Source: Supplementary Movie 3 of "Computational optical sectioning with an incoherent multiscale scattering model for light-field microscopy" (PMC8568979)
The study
Light-field microscopy records a whole 3D volume in one snapshot, and the volume is then computed. The authors test a reconstruction model (QLFM) that includes out-of-focus fluorescence, scattered light and optical aberrations, in fly embryos, zebrafish larvae and mice.

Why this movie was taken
It compares reconstruction methods on whole-brain calcium imaging. The sample is a living Tg(huc:GCaMP6) zebrafish larva, 4–5 days old, mounted in agarose, with the calcium sensor GCaMP6 in neurons (brighter when calcium rises). It was imaged at 24 Hz with a 20×/0.5 NA objective. Views are 3D renderings in a wire box; colour is intensity (photon number), dark green to yellow-white, with a different maximum for some methods. The first frame is one large view, "Traditional LFM [14]". The last has four panels: Traditional LFM [14] (top left), Traditional LFM [29] (top right), Multiscale (model without scattering, bottom left) and QLFM (with scattering, bottom right). Printed clock 9.62 to 159.36 s; playback 8×. Scale bar 200 µm; its length on screen changes with the layout.

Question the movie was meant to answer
How do the brain and its calcium signals over time look under each reconstruction method, and do the methods differ?

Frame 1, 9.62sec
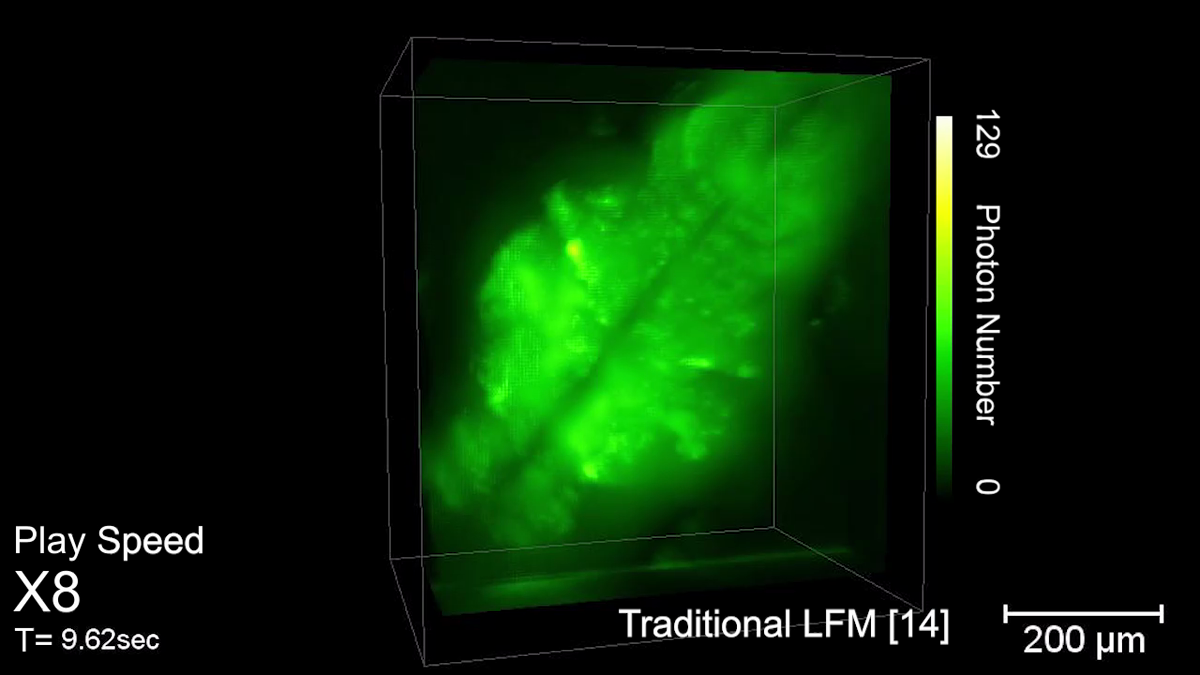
The brain of a living zebrafish larva is being filmed as its neurons signal. Nearly all its neurons carry GCaMP6: when a neuron fires, calcium enters through voltage-gated channels, binds the sensor's calmodulin domain and makes it fluoresce more. Spikes last milliseconds, but the calcium and sensor signal decay over hundreds of milliseconds to seconds, so 24 Hz sampling follows bursts and population activity rather than single spikes.

The two hemispheres flank a dark midline. The broad paired lobes are probably the optic tecta, which process visual input, with the smaller, dimmer forebrain lobes at the narrow end and the hindbrain, which helps drive swimming, running out of the volume at the other. No stimulus is described, so any activity would be spontaneous as far as we know. The experiment asks how faithfully each reconstruction recovers these signals from scattering tissue.

At 9.62 s the tissue glows at a moderate level, brightest in the tecta, with one intense spot at the rear edge of one tectum and no equally bright partner across the midline. That spot could be active cells or neuropil, but one frame cannot separate high calcium from dense sensor expression. The haze and fine grid come at least partly from the reconstruction, so single neurons are hard to isolate.

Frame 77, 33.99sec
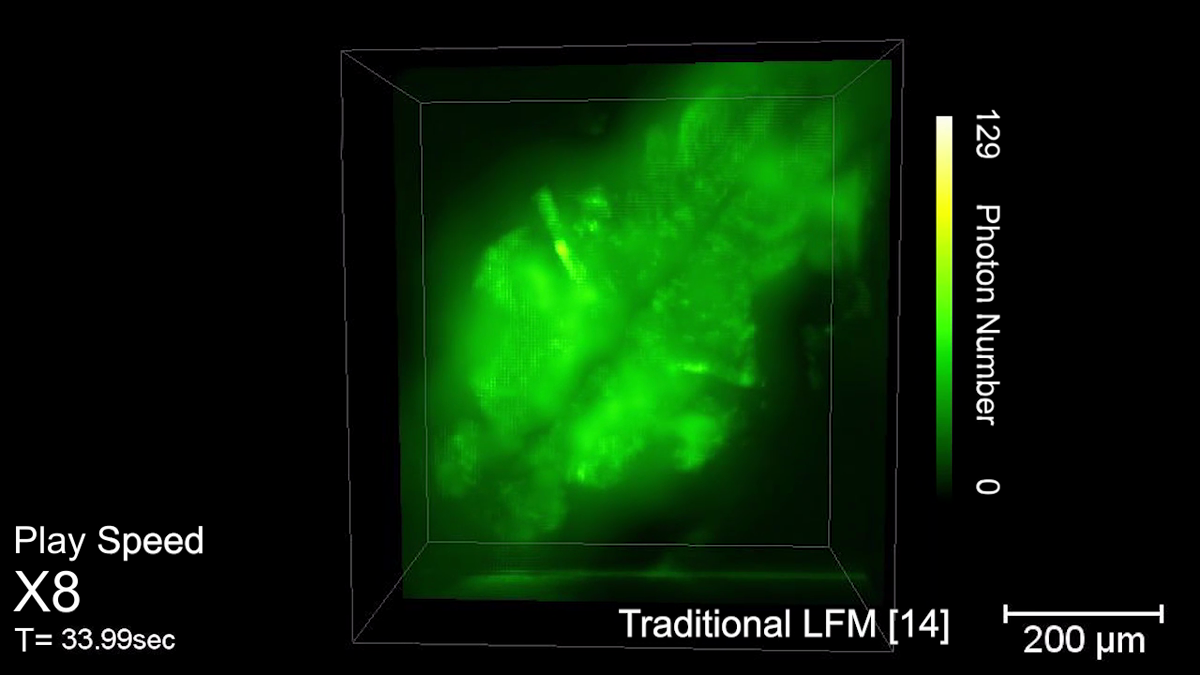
A small group of cells beside the midline, behind the tecta, has a burst of activity. Two or three points are faint at 9.62 s, bright by 10.90 s, hold until 13.47 s, fade through 17.31 s and are lost in the background by about 18.6 s. That fits firing that raises calcium, followed by pumps clearing it and GCaMP6 releasing it, although several seconds of glow suggest repeated spikes rather than one. A second small patch, in the lateral tissue behind the other tectum, brightens separately at about 16 to 17 s and dims by 18.6 s, so small groups are active independently.

The intense structure at the rear of one tectum stays bright throughout, so dense sensor-filled neuropil or sustained calcium fits better than a burst. It is also not unpaired, as I implied: a dimmer, mirror-placed band lies across the midline. The pair could be fibre-rich tissue at the tectum–cerebellum border.

Elsewhere a faint, roughly bilateral rise in the hindbrain flanks and tecta appears at 21.16 s and is gone in the next sample, so weak shared activity is possible. There is no strong synchronous wave. The viewpoint turns, so changes in outline and slow shifts in brightness are not evidence of activity.

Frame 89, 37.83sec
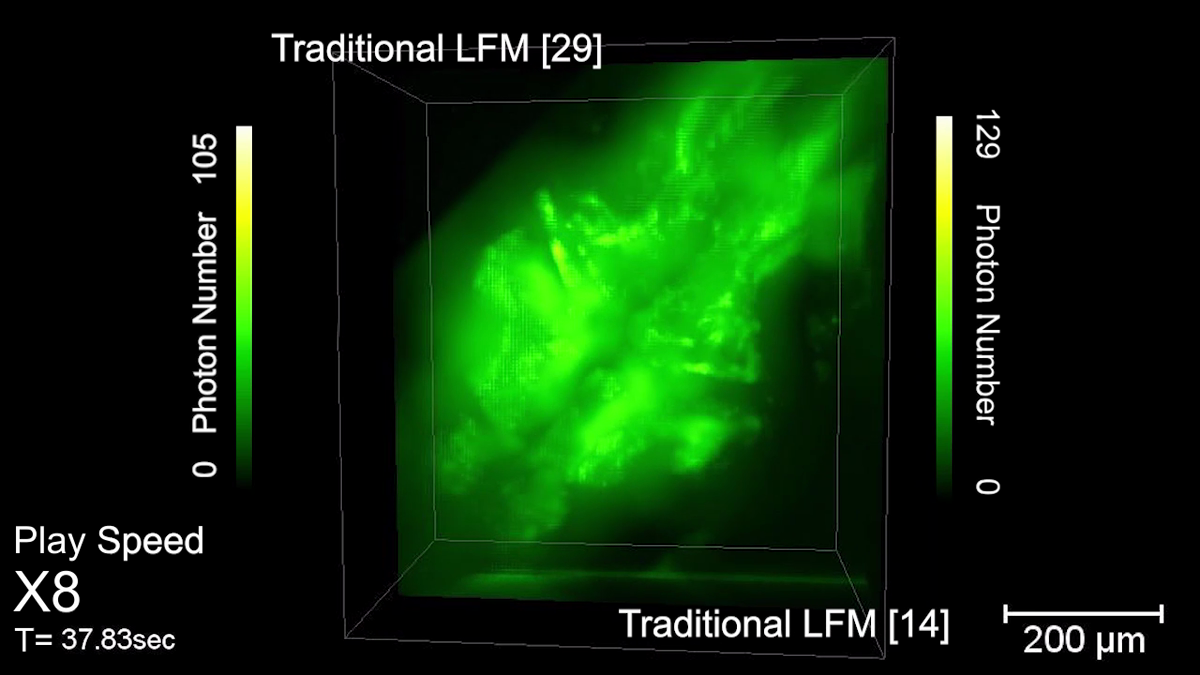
Much of the brain now fires in two closely spaced, synchronised bursts, a change from the earlier local activity. At 35.27 s both tecta brighten by roughly 12 to 15%, most strongly in their inner parts, while patches just behind them, probably cerebellum, and both hindbrain flanks rise by about 16 to 25%. By 36.55 s most of that extra signal has gone, and at 37.83 s it returns with stronger recruitment of the hindbrain, where streaks and patches light up on both sides of the midline. The forebrain lobes change least.

Such uneven, roughly bilateral brightening fits calcium entering connected populations, then being cleared within about a second. At 37.83 s the tectal tissue also jumps by roughly 3 µm, while the wire box keeps its smooth turn. The larva was probably trying to move, which makes a spontaneous motor command more likely. In other larval zebrafish, hindbrain and cerebellar populations are active with spontaneous fictive swims (PMC4841782). The tail is not filmed, so the behaviour itself is not seen, and these samples cannot show which region leads.

The switch to the second reconstruction has so far reached only the dark margin beside the brain, so it does not explain these bursts.

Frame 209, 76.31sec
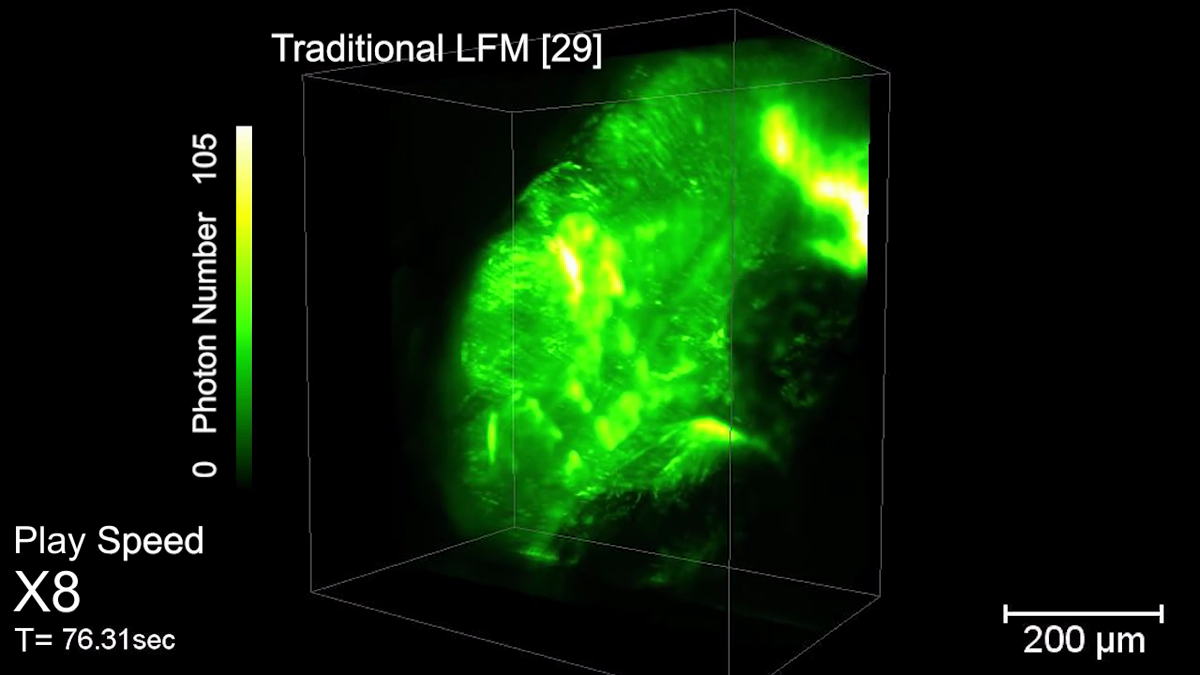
The second burst is being cleared: at 39.12 s the extra signal across the tecta and hindbrain has roughly halved, though the forebrain lobes are still raised, and the tectal tissue has returned from its brief jump. Calcium is therefore falling after a twitch-like movement rather than rising again. Once the second reconstruction covers the whole volume, by 50.66 s, the brain's bright patches and fibre-like streaks hold nearly the same pattern through 76.31 s, with no population burst of that size.

The big change before 50.66 s comes from the reconstruction replacing the first one across the brain, with its own intensity scale, so it cannot be read as rising calcium, and it hides the last part of the decay. The intense structure at the rear of one tectum appears in both methods, which strengthens the case for dense, sensor-filled neuropil over a burst.

The brilliant mass at the hindbrain end was dim in the first method, appears as the new one uncovers it, and then stays unchanged against the volume's cut edge. Probably it is misassigned light from tissue beyond that edge, not sustained firing.

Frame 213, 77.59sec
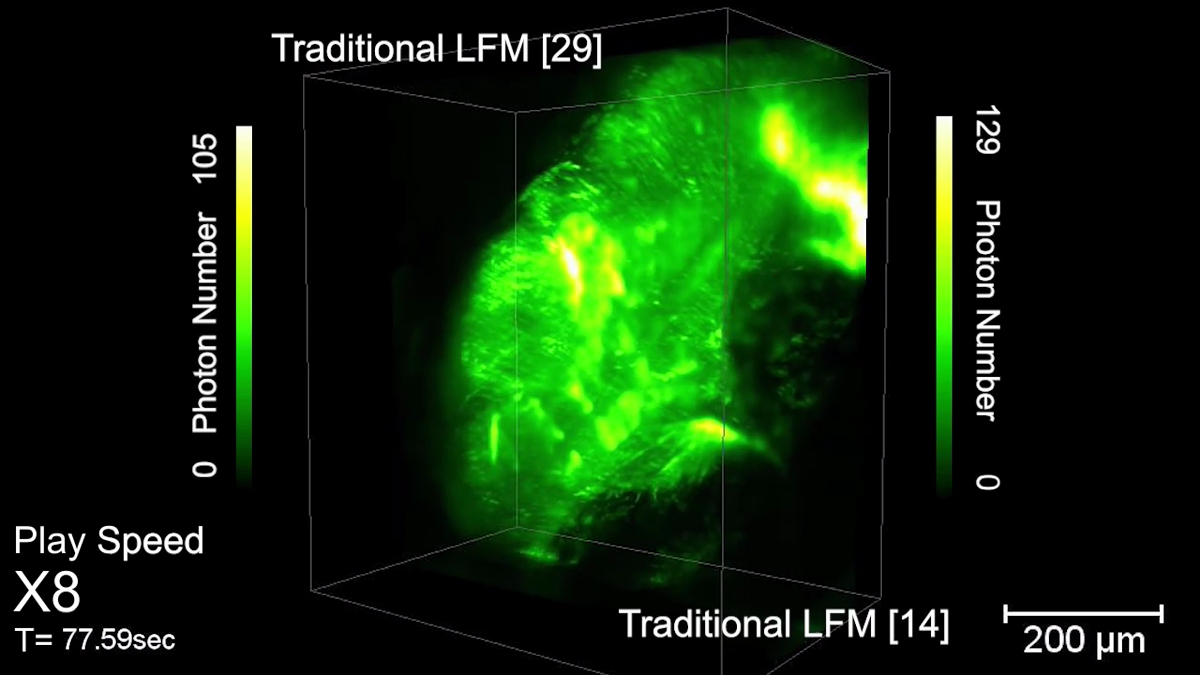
The brain stays near the same level of activity over these 1.3 seconds, with no population burst like the pair near 36 s. The tecta, the patches along the midline and the fibre-like streaks keep their pattern, and any difference in tectal brightness is too small to call a calcium change. Because these two samples are close together, they leave less room for a missed burst than the earlier 6.4 s gaps, though a response that rose and cleared within about a second could still have slipped between them. The steady glow is probably mostly resting GCaMP6 fluorescence, which reflects baseline calcium and how much sensor each region holds, so it does not show that these neurons are silent.

A label and intensity scale for the first reconstruction (maximum 129, against 105) have returned, but the brain itself still looks unchanged. Brightness differences between the two methods should not be read as calcium changes.

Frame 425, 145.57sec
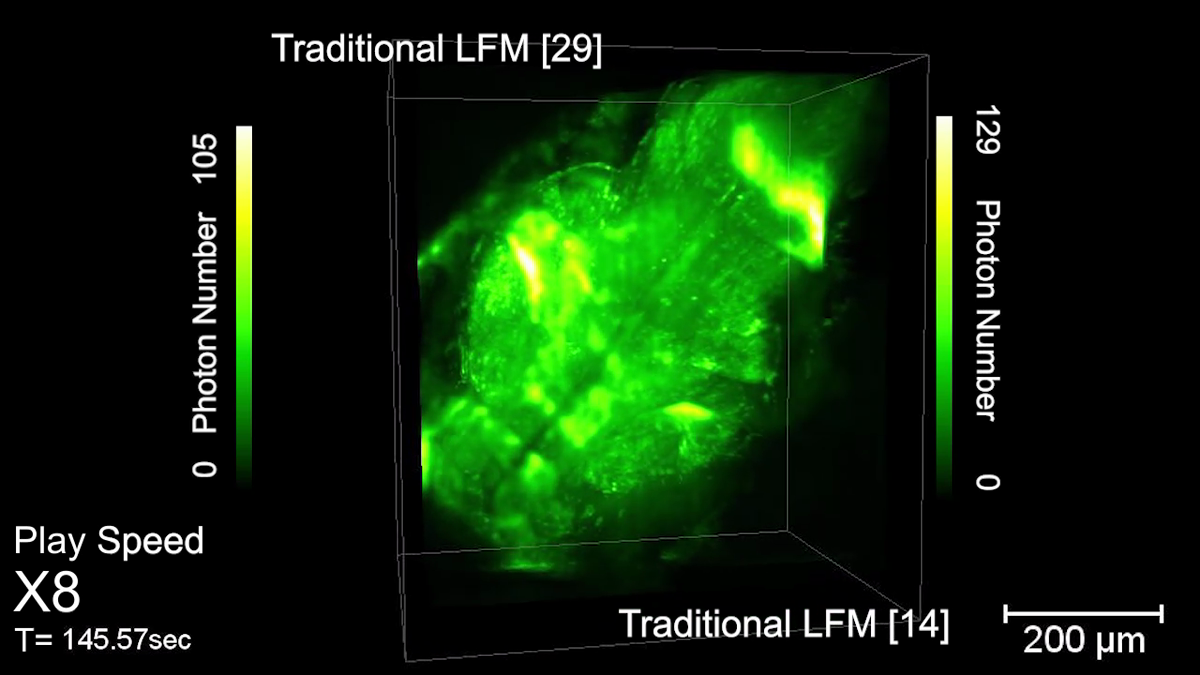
The brain has no burst on the scale of the pair near 36 s, but it is not quiet. At 107.09 s the tecta, most of all the inner part of one of them, and a hindbrain flank brighten weakly together, and the extra signal is gone by the next sample 1.3 s later. That fits a small, shared spontaneous calcium rise. Otherwise the bright patches return to nearly the same places at 145.57 s as at 77.59 s, which fits resting GCaMP6 fluorescence set by sensor density and baseline calcium.

The large dimming and recovery of the tecta and hindbrain are not calcium changes: the first reconstruction sweeps over most of the brain by about 93 s, holds until about 110 s, and then the second returns by about 124 s. The intense tectal structure loses its extra brightness where the sweep crosses it, while the part beyond still glows. I said earlier that both methods support it as dense neuropil; that support is now weaker. The brilliant hindbrain-end mass also becomes diffuse haze and then returns, as expected if it is misassigned light.

From the turned viewpoint, faint straight lines run lengthwise through the hindbrain, possibly axon tracts, though reconstruction streaks could look similar.

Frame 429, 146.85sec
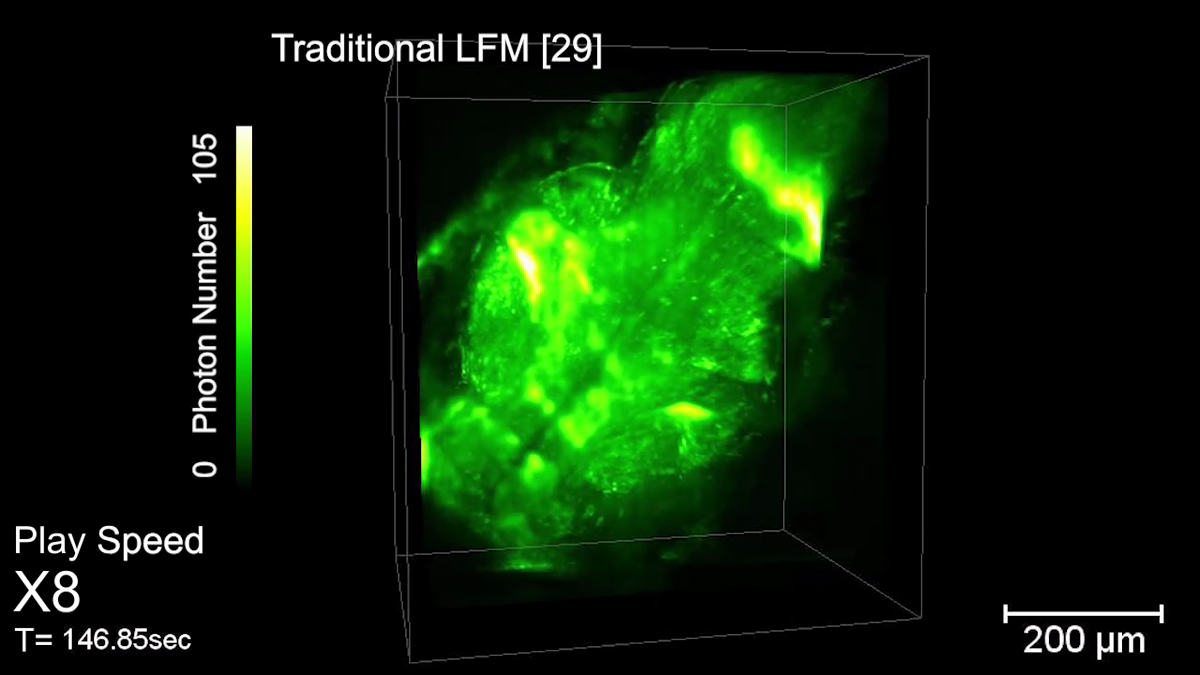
The brain did not visibly change its activity over these 1.3 seconds. The tecta, the midline patches and the speckled tissue toward the hindbrain keep the same pattern and nearly the same brightness, so no population burst like the pair near 36 s is under way at either moment. One reconstruction, with one intensity scale, covers the brain in both samples, so a large calcium change in these regions should have shown. A brief response between the two samples, or weak firing in scattered cells, could still be missed.

The steady glow again fits mostly resting GCaMP6 fluorescence. The brilliant hindbrain-end mass keeps its shape and its abrupt edge, which adds no sign of calcium rising and being cleared there. That agrees with misassigned light, though steadiness alone would also fit tissue rich in sensor. Only the first reconstruction's label and scale have gone, and that says nothing about the neurons.

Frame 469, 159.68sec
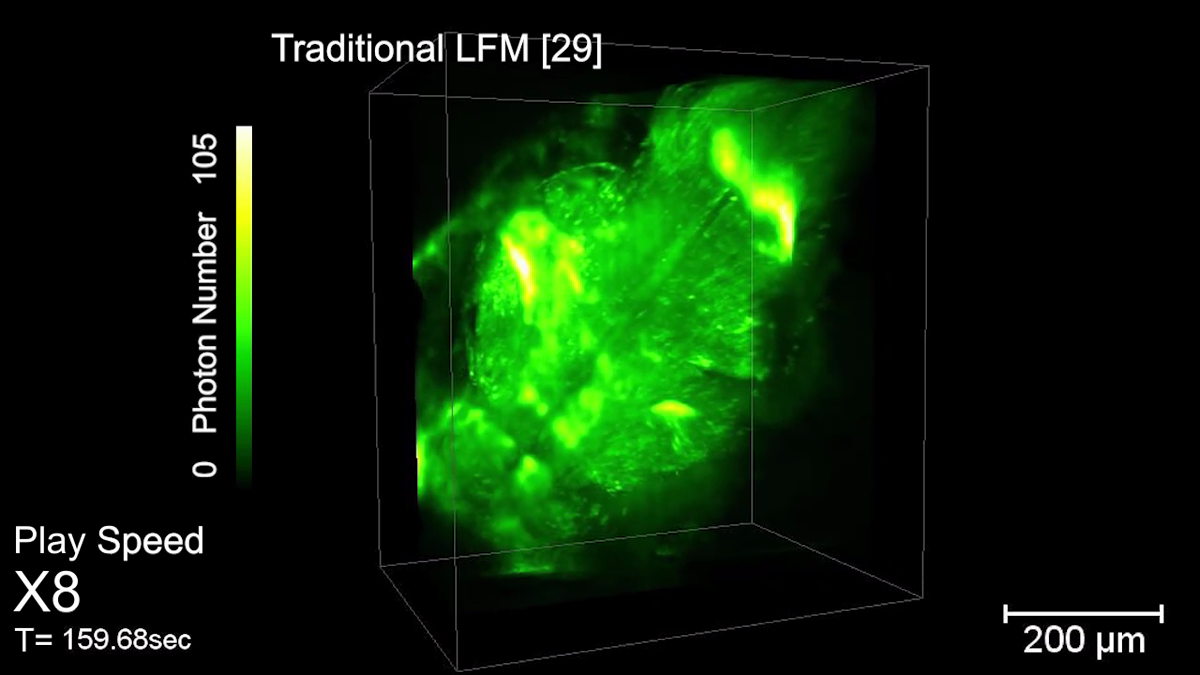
The brain shows no large population burst over about 13 seconds. The tecta, the patches flanking the midline and the speckled hindbrain tissue hold nearly the same pattern, and the small shifts follow the turning viewpoint. A weak rise at about 153.3 s lifts a hindbrain flank and parts of the tecta slightly for about one or two samples, so a small shared calcium rise is possible, far below the pair near 36 s. One reconstruction and one intensity scale apply throughout, so this faint change is not a switch of method.

The intense tectal structure and the hindbrain-end mass stay nearly constant, which again argues against strong calcium rising and clearing in them, but cannot separate sensor-rich tissue from misplaced light.

As the view turns, a thin dark line along the hindbrain becomes clearer, roughly in line with the gap between the midline patches. It is probably the midline, where cell-poor tissue or the ventricle holds little GCaMP6, though a reconstruction streak remains possible.

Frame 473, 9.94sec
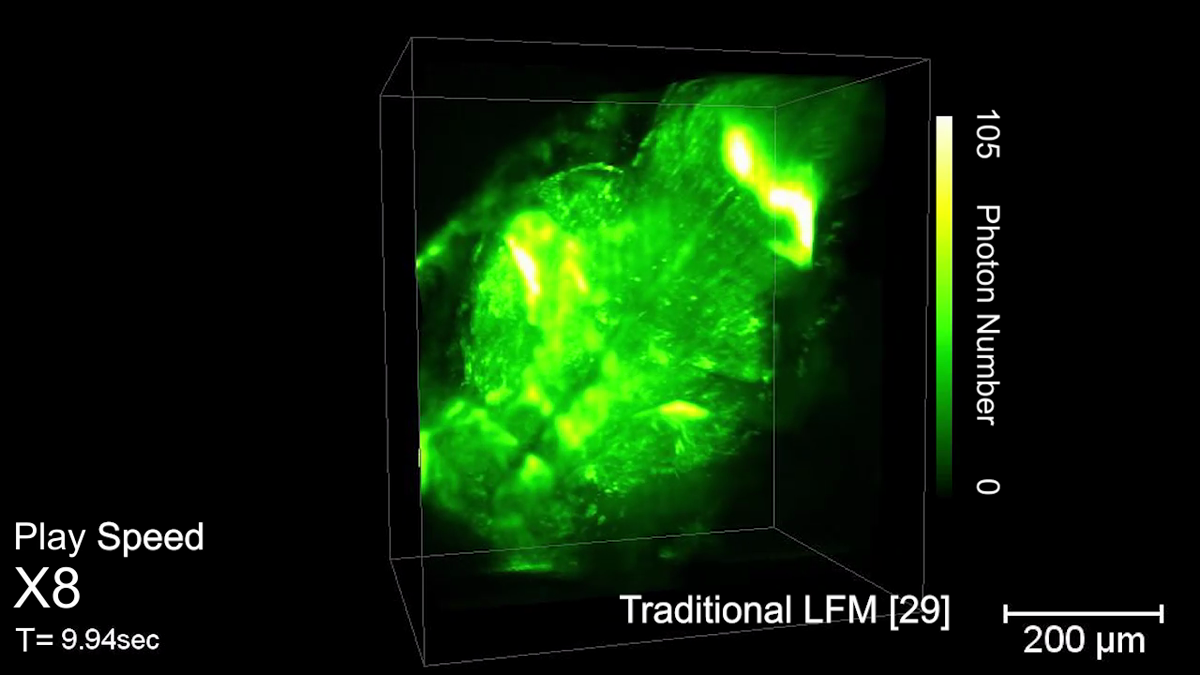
The system has not moved forward: the clock returns from 159.68 to 9.94 s, so the same larva's brain is seen again near the start of the recording. Both moments use one reconstruction and one intensity scale, so early and late states can be compared, allowing for a slightly turned view.

The early brain shows no pattern like the paired bursts near 36 s. The tecta and midline patches keep almost the same layout after 150 s, again fitting resting GCaMP6 fluorescence. The hindbrain-end mass, however, is clearly brighter early, and the intense tectal structure slightly so, while the isolated bright patch on the other side of the brain is similar and one forebrain patch is, if anything, dimmer. Uniform photobleaching alone would not explain that mixture; regional calcium differences, uneven bleaching or slight tissue movement could contribute.

My earlier description of the hindbrain-end mass as constant holds only over short spans, though misassigned light could also fade if its source did.

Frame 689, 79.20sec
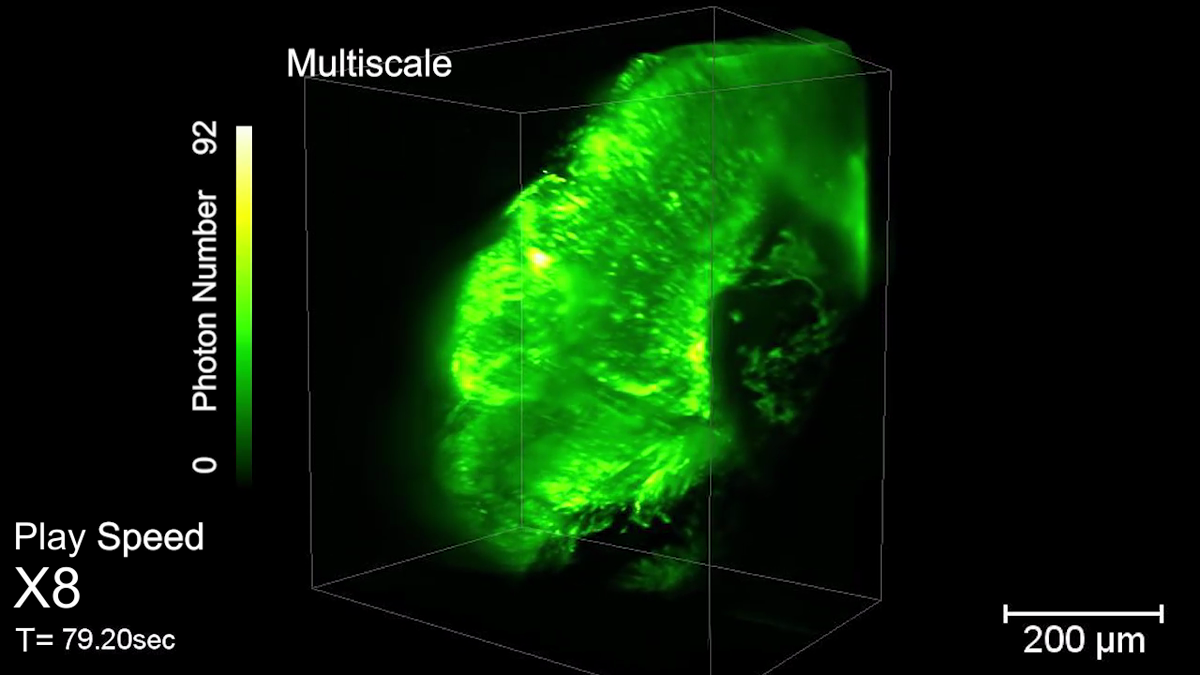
The second reconstruction now shows the same pair of bursts near 36 s. At 35.59 s patches of the probable cerebellum and hindbrain flanks are about 8 to 16% brighter than at 34.31 s. At 38.16 s the rise is larger, about 40% in one cerebellar patch and one hindbrain flank against about 10% in the tecta, before it drops at 39.44 s. Finding the bursts in a second method, at the same clock time, makes a calcium rise in real neurons much more likely than a reconstruction artefact. After about 51 s no burst of that size appears, and from 56.11 to 79.20 s, under one reconstruction, the bright spots and tectal borders hold their pattern, fitting mostly resting GCaMP6 fluorescence.

The Multiscale model now resolves the tecta and hindbrain into many small bright points, probably neuronal cell bodies or small clusters, though some look stretched. At the tectum–hindbrain border, a compact bright spot survives where the intense tectal structure lay, so sensor-rich tissue there remains plausible.

The hindbrain-end mass shrinks to faint edge haze, strengthening the misassigned-light reading. The broad midline patches and the isolated bright patch also vanish, so I was wrong to treat their persistence as good evidence of resting fluorescence in real structures.

Beside the hindbrain, a dark cavity holds thin curved strands and speckles, possibly the inner ear with its sensory neurites, though skin autofluorescence could look similar.

